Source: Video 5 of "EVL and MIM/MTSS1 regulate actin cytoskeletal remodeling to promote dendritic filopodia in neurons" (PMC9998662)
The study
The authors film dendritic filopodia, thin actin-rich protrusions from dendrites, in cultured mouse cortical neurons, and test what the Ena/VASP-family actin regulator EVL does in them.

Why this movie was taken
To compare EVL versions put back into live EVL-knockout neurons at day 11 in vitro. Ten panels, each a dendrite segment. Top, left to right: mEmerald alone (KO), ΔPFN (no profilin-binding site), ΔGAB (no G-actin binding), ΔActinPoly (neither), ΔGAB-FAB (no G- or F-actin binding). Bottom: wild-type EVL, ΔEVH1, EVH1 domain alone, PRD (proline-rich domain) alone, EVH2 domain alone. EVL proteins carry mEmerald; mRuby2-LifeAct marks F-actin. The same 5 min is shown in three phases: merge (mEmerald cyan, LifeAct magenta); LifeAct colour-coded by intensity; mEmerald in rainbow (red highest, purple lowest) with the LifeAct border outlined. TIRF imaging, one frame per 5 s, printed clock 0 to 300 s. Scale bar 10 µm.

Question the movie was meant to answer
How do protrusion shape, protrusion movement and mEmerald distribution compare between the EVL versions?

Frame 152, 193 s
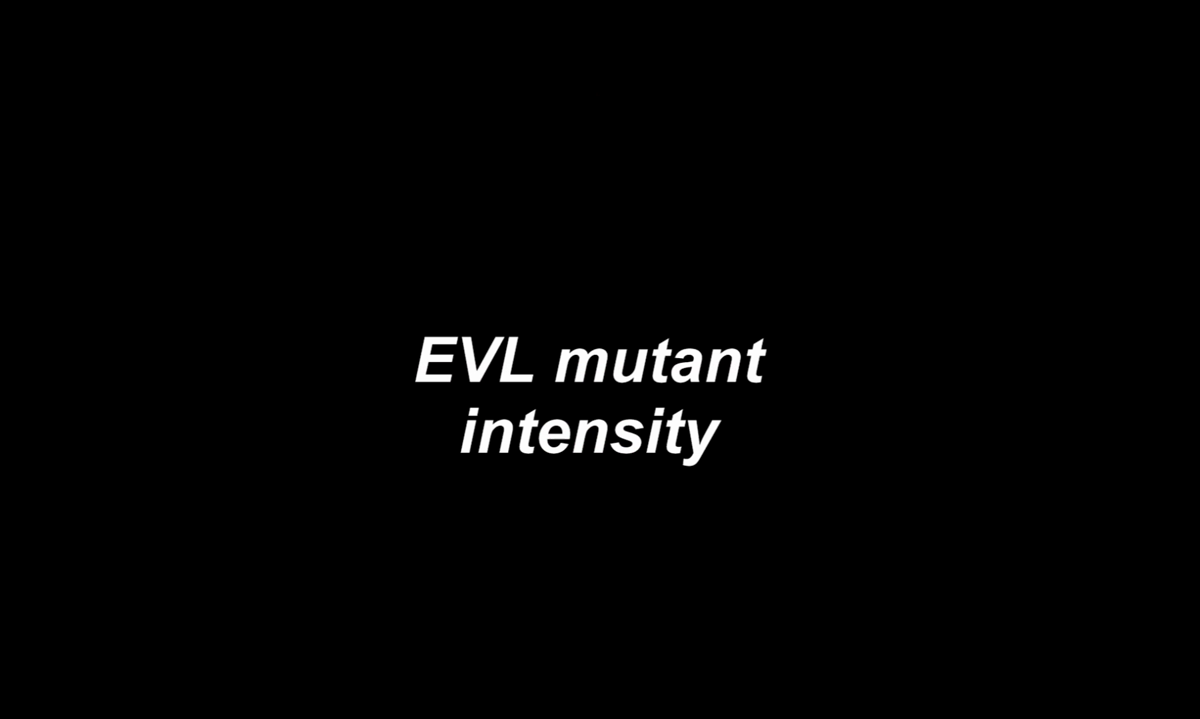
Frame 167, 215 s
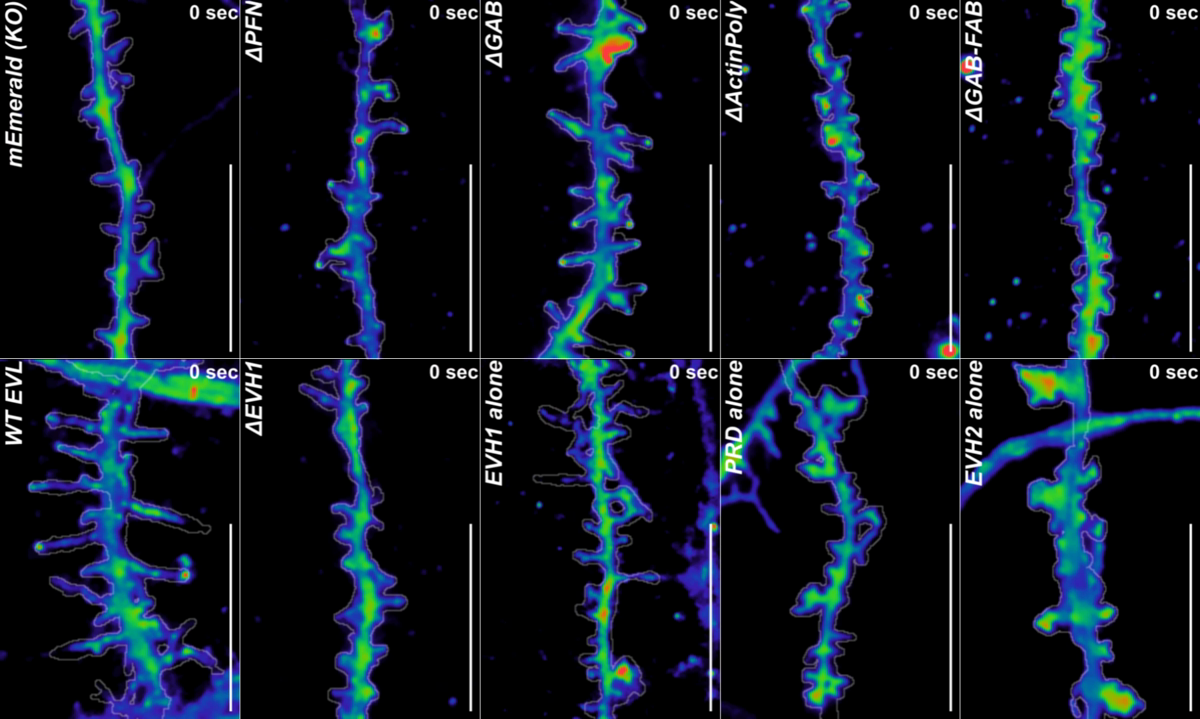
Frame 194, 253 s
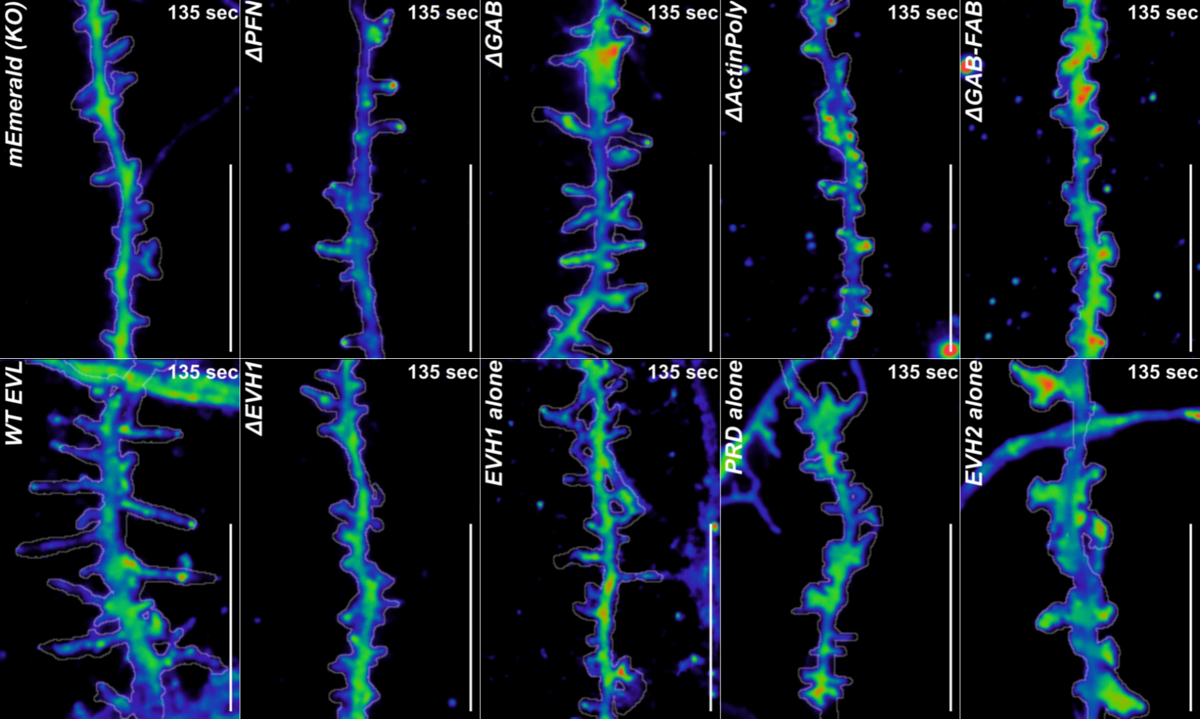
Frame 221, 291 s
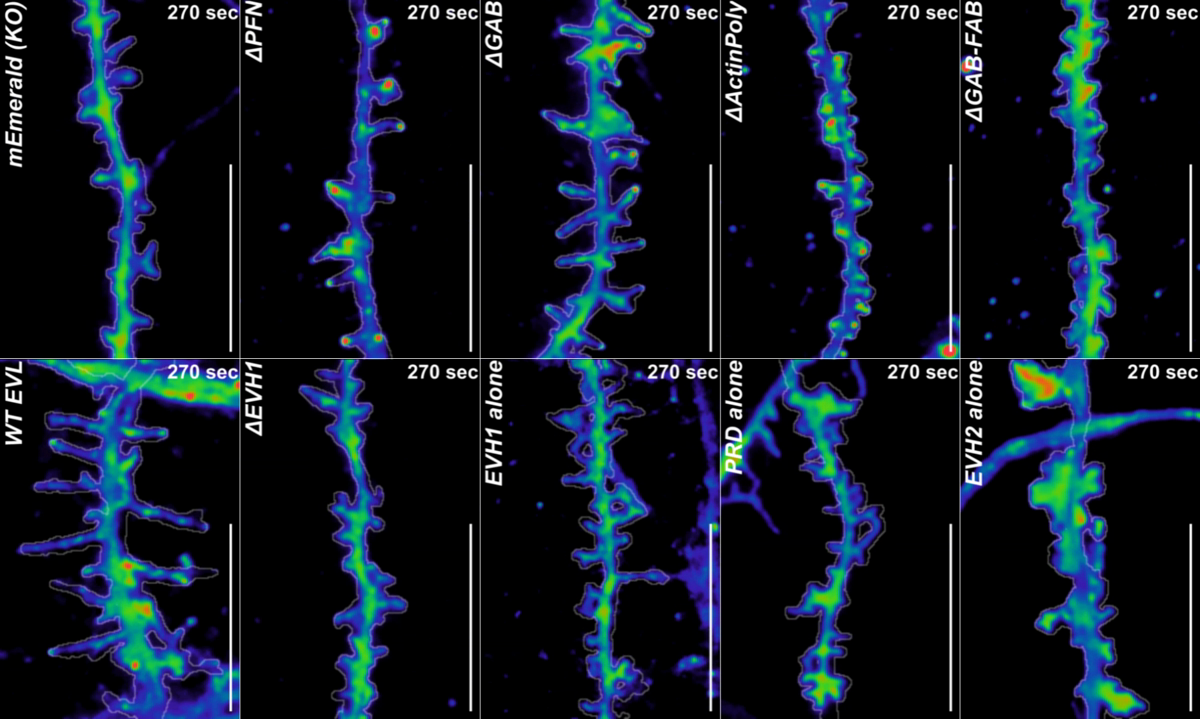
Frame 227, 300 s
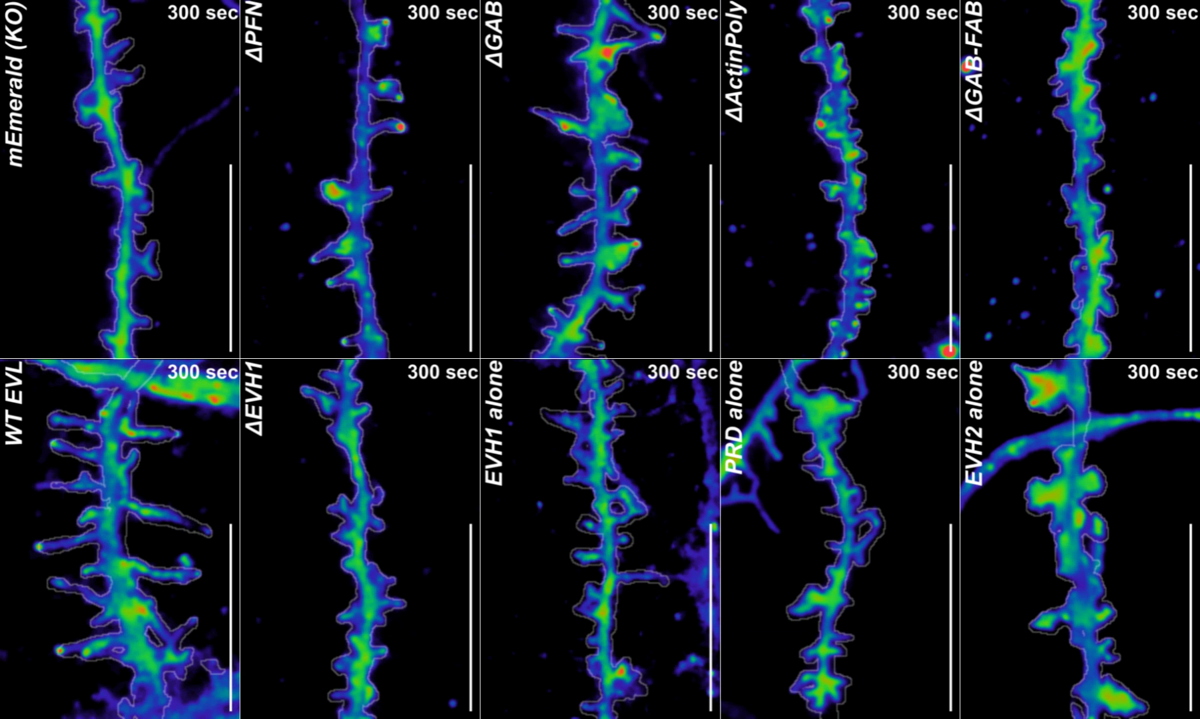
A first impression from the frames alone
One ΔGAB filopodium appears to lose its tip protein when longest, regain it on shortening, then open into a veil. Seen: a filopodium with a ΔGAB tip focus at about 175-205 s is long with an almost empty distal end by 235 s. It is shorter and marked again at 265-270 s. At 300 s a fan-shaped veil stands in the same place, filled with ΔGAB and LifeAct and with the hottest spot at its outer end. The notes treated these as separate events; their shared position suggests one protrusion passing through all the states. Inference: tip clusters may be stripped during late extension and rebuilt on stalling. A strong cluster that cannot bind G-actin might then fail to hold filaments in a bundle, so a branched network spreads sideways. Known: Ena/VASP proteins act in both filopodia and lamellipodial veils. The sequence on one structure would be a useful clue to how a filopodium changes type.

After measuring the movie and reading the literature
Filopodium loses tip protein, regains it, then fans
One thin protrusion on a neuron's dendrite, carrying an altered form of the actin regulator EVL, lost most of the protein from its tip while growing longest, slowly regained it after shortening, and then widened into a fan; the full sequence was seen once, and a filopodium with normal EVL also fanned out.

Not tested, because the movie cannot test it: whether ΔGAB EVL leaves the tip by dissociation, whether the fan is branched actin, and whether the mutation matters. The mutant comparison that could be made was not significant (p=0.43 against wild-type EVL, 0.28 against Video 2).

What is seen is one filopodium in one ΔGAB dendrite, followed through 61 of 61 time points. It rests at 1.6-1.9 um with a flickering ΔGAB focus and extends twice. Both extensions follow a strong focus, which then dims. In the second, tip ΔGAB falls about 16-fold between 200 and 215 s and LifeAct about 3-fold; ΔGAB flickers weakly, then is almost gone at 235-240 s, at about 3 um. After shortening, the focus rebuilds over about 40 s at nearly constant length. At 290 s a second spot appears on the shaft, and by 300 s a sheet reaches a neighbouring stub, with the tip focus still at its corner.

TIRF height should dim both colours almost equally, so it explains the second loss poorly. It may explain the first, where both fell alike (log2 -1.0 and -0.8). In this panel tip EVL fell in 18 of 21 extensions of 11 filopodia, a set that includes the target, and halved in 8 (p=0.005; random windows 12% halved). LifeAct often fell too; EVL's excess is only suggestive (16 of 21 events; p=0.083). Halving is similar with wild-type EVL, 5 of 16, and in Video 2, 9 of 32.

The proposed link from strong focus to veil is weak. Eight of eight earlier foci on this filopodium, at 150-205, gave no veil, and a wild-type EVL filopodium flared twice. Against my reading, the veil coincides with the highest tip signal, 228-236, and EVL rises in it about one frame before actin. With one veil, neither point can be settled. The stub, which bulged at 10-20 s, may supply part of the fan.

The source paper reports fluctuating EVL tips that brighten before protrusion, and flaring as a shape. Its ΔGAB kymograph, of a neighbour, appears to show foci between length peaks. The nearest outside work has Ena fading from nascent growth-cone tips and filopodia extending without ENA enrichment.

Conclusion: a real, well-resolved single sequence, most simply known tip cycling followed by a flare. The juxtaposition in one ΔGAB filopodium is what remains new; cause is untested.

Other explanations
1. Tip leaves the TIRF field when long (about 20% as main cause in the target's second extension; open for its first and for other filopodia). For: LifeAct also falls (target first extension -0.8; panel median -0.38). Against: with penetration roughly proportional to wavelength (established optics; 488/561 lasers), a 16-fold loss at 488 predicts about 11-fold at 561; about 3-fold was measured. Background clipping weakens this argument.
2. First reader's chain: a strong ΔGAB cluster fails to hold the bundle, so a veil spreads (about 8%). For: the strongest tip signal of the movie (228-236) coincides with the veil, and EVL leads LifeAct by about one frame. Against: 8 of 8 earlier foci of 150-205 gave none; WT EVL also flares; the focus stays at the outer corner.
3. Neighbouring stub produces part of the fan (about 25% contribution). For: the stub bulged at 10-20 s and the 300 s fan merges with it. Against: the sheet is first seen by the filopodium shaft. A wrong identity for the filopodium itself is unlikely (about 5%).
4. Folded or settling membrane (about 15% contribution). For: both channels rise together. Against: nothing decisive; no membrane marker.

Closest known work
Nearest: PMC11006392, Ena-TOCA-1 (opened, passages): in Xenopus growth cones Ena and TOCA-1 are abundant before protrusion, then one or both (especially TOCA-1) fade from the nascent tip within seconds. Same: loading before, fading during protrusion. Differs: initiation, growth cone, no ΔGAB, no veil.
PMC5626553, Filopodyan (opened, passages): ENA tip signal tracks movement in some filopodia and not others, with an example extending without ENA enrichment; finger shapes are interconvertible; tips drift out of focus. Differs: no mutant, no veil.
PMC9998662 (source, opened): tip cycling before protrusion, flaring class; differs in no single-filopodium sequence.
PMC2639383 and PMC10047565: abstracts only; Arp2/3 in filopodia, and ruffles replacing filopodia without Ena/VASP.
Left as new: one documented ΔGAB dendritic filopodium passing through loss, regain and veil. No new mechanism is shown.

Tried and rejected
Veil needing ΔGAB: not supported; a WT EVL filopodium flares twice. Any strong focus as sufficient trigger: 8 of 8 earlier episodes at 150-205 without veil; a threshold above 205 is untested. Length-intensity correlation: weak and mixed in sign (target rho -0.29; other ΔGAB filopodia -0.75 to +0.53). First event test used unequal windows and overlapping events and overstated the effect (EVL-LifeAct p=0.013); redone with equal windows, non-overlapping events, random-window null and per-filopodium tests (p=0.083). Some traces are poor: G14 dropped; W4, E1, E2, E10, E11 jumpy; G4 bent. WT and V2 comparisons are rough, and no significant difference is not evidence of equality.

